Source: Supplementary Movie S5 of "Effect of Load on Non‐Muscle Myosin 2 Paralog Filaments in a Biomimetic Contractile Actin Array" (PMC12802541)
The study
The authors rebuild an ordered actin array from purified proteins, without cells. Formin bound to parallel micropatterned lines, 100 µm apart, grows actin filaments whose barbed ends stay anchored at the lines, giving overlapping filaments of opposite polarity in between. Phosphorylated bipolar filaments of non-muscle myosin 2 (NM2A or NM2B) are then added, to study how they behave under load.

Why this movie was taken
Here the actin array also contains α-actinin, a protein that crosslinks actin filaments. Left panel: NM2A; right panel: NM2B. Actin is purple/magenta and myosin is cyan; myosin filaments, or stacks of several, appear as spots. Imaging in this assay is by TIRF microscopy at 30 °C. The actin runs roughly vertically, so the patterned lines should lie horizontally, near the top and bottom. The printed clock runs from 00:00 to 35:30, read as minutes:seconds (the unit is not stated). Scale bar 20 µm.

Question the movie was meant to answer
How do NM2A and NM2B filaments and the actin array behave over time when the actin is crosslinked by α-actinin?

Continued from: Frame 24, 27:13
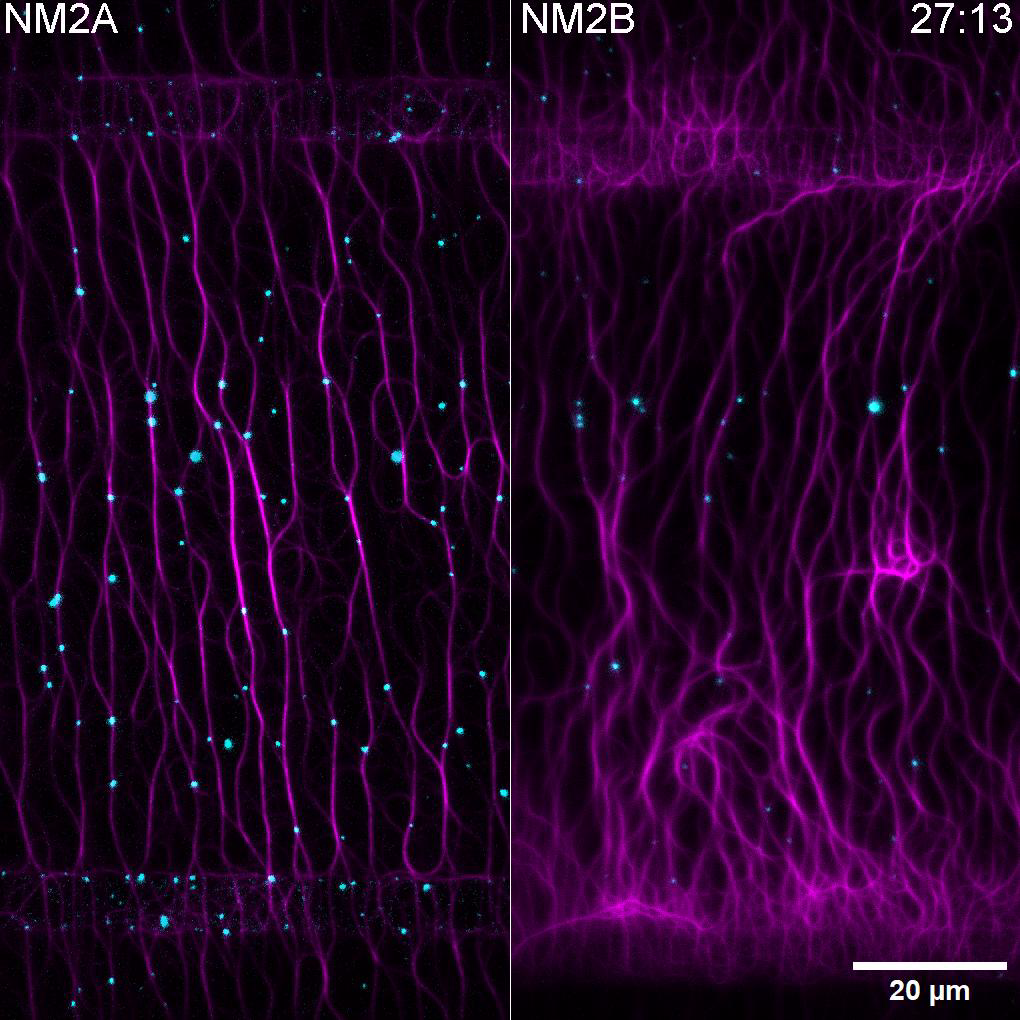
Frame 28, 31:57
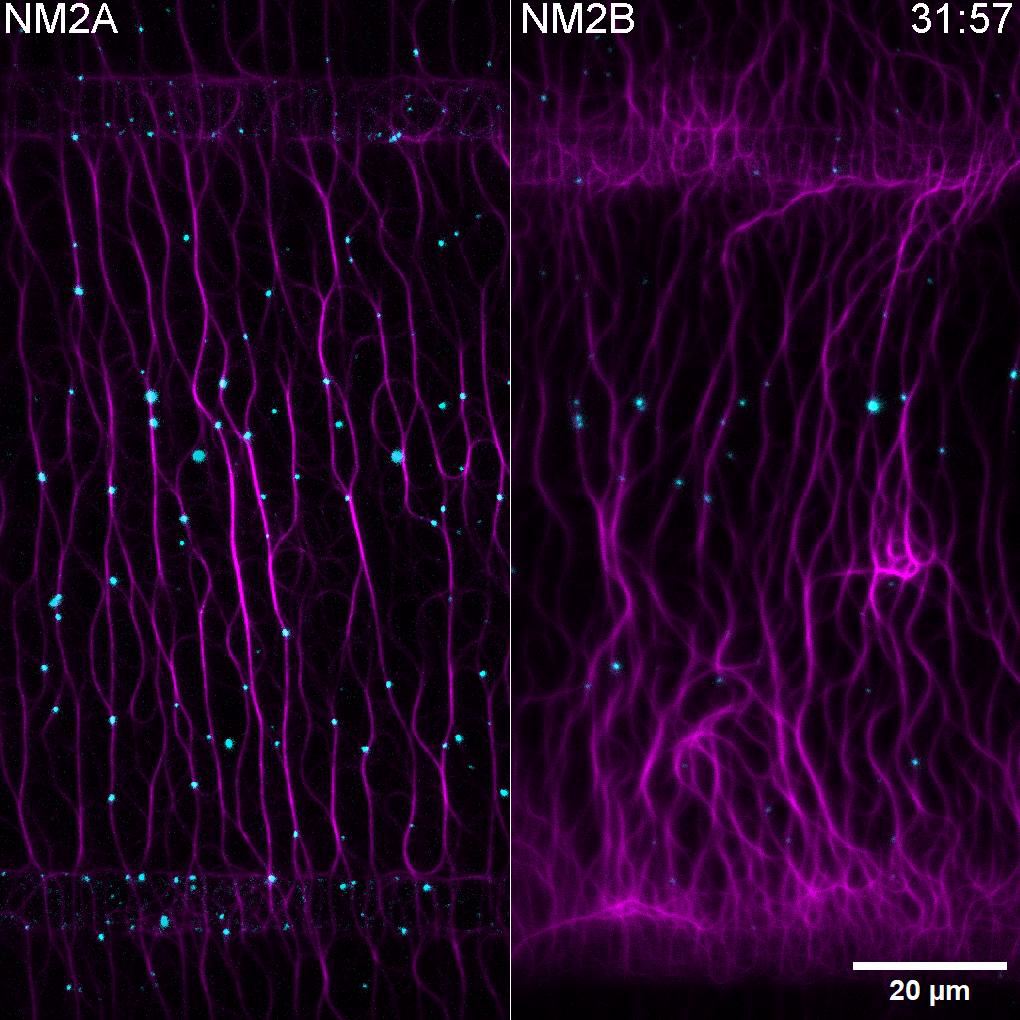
NM2A still walks on crosslinked actin, and its runs tend to end in long pauses. A spot in the lower left, the one of the oppositely moving pair that was heading away from the lower line, moves about 4 µm farther from it. Most of that comes in the first two steps, and it nearly halts about 2 µm short of a large, stationary stack. Local opposing pulls, denser crosslinks or the stack's grip could brake it. On a nearby strand below, another spot first holds, then jumps about 3 µm the opposite way, again fitting mixed polarity. The earlier walker on the leftmost strand now stays put.

A spot disappears from a thick central bundle, probably by detaching, and the bundle does not visibly relax or change its bends. That motor was therefore probably not shaping it; α-actinin and the anchors may be enough to hold it.

NM2B gains a spot on a mid-gap strand late on. One small NM2B spot above the larger mid-gap knot also creeps a little over 1 µm down its bundle toward the knot while the largest stack beside it stays still. So at least some NM2B is probably engaged and moving, only very slowly. Its other brighter spots and the knots hold, and neither array contracts.

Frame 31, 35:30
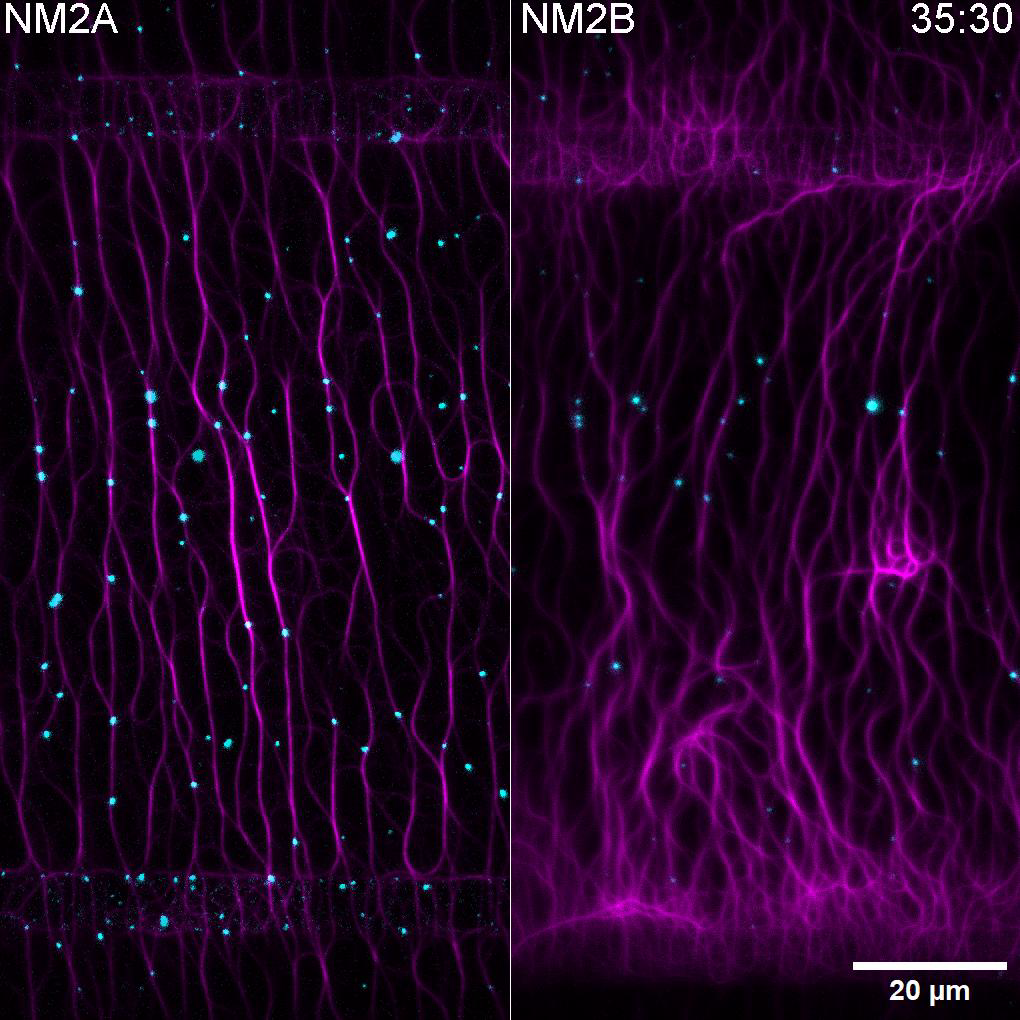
NM2A ends the movie still walking on crosslinked actin. One spot appears on a thick central bundle about 3 µm beyond a small motor that stays, unchanged, on the neighbouring strand, so it probably landed rather than split off. It then runs away from the lower line at about 2.6 µm in each of the last two steps, near 36 nm/s, so thick α-actinin bundles do not by themselves stop NM2A. To its right, two spots each creep about 4 µm toward the lower line, again fitting mixed polarity. A bright stack appears near the upper line, then lies about 5 µm deeper in the gap and brighter, so it may have moved and gained filaments or been replaced. The walker that halted beside the large lower-left stack is gone by the first step; it may have joined the stack or detached.

The small NM2B spot above the knot creeps about 2 µm farther along its bundle, near 9 nm/s. NM2B also gains a brighter mid-gap spot and one at the right edge, while most others hold. Neither array contracts, and bends and knots persist throughout. NM2A thus walks, pauses and merges or lands as stacks, whereas NM2B mostly stays put or creeps. Long-lived attachment under load could explain this, but surface sticking of the still spots and the unmatched actin remain alternatives.

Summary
Formin on the lines anchors actin barbed ends, and α-actinin ties overlapping filaments from facing lines into bundles. NM2 filaments walk toward barbed ends and should build tension where they grip antiparallel actin. At 00:00 both arrays were already bundled, with many bends, and the NM2B array held denser knots.

NM2A stayed mobile but slow. One spot worked about 5 µm toward its line by 08:17, paused, and restarted by 17:45. Another sat still, then walked about 18 µm the opposite way between 08:17 and 17:45, as mixed polarity allows. A third reached the lower line by 20:07. Runs went at about 25 to 60 nm/s and often ended in long pauses. Stacks landed ready-made or grew when two spots became one.

Most NM2B spots held their places; one crept about 4 µm along a bundle after 17:45. Thin NM2A strands merged or bent, but thick bundles kept their shape and neither array visibly contracted by 35:30.

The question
Largely answered. With α-actinin, NM2A walks in both directions, pauses and merges, but the array does not shorten (08:17, 13:01, 17:45, 35:30). About 70% of NM2A spots hold their place from one frame to the next, against about 95% for NM2B. In the authors' companion movies without the crosslinker, NM2A strips most actin from the gap to the lines within about 40 minutes, and NM2B pulls bundles straight over two hours. Their legend says crosslinking reduces motility and prevents contraction and severing.

The cause is less certain. α-Actinin resisting sliding fits NM2A best. The NM2B array here carries far fewer motors than its companion, so scarcity could also explain its lack of contraction. Still NM2B spots may be loaded, inactive or surface-stuck. Tension is not measured, and the arrays are unmatched.

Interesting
1. NM2A walkers slow at the end of a run and often fuse with a motor they meet: on bundles (13:01), at the line (20:07) and on the leftmost strand (23:40). Brightness roughly adds, so merging is well supported; NM2 stacks form this way on single actin filaments (PMC5829915). What brakes them (junctions, opposing pulls, crosslinks) is a guess. Tracking motors on polarity-marked bundles while varying α-actinin would help.

2. Two NM2A strands merge into one brighter bundle below a stationary spot (by 22:29, kept at 27:13). α-Actinin probably zips touching strands without an advancing motor, though a crowding agent could too. I am fairly sure of the merger, less of the mechanism. Labelled α-actinin, and the same array without myosin, would test it.

3. Some NM2A bundles make U-turns, one at the lower line from 00:00 to 35:30 and a mid-gap one, faint at 00:00 and sharper by 17:45. In the companion assembly movie, actin curls into loops with no motor present, so growth alone can make them. A bundle's polarity could therefore reverse locally, which is a guess. Following single motors round a bend would test it.

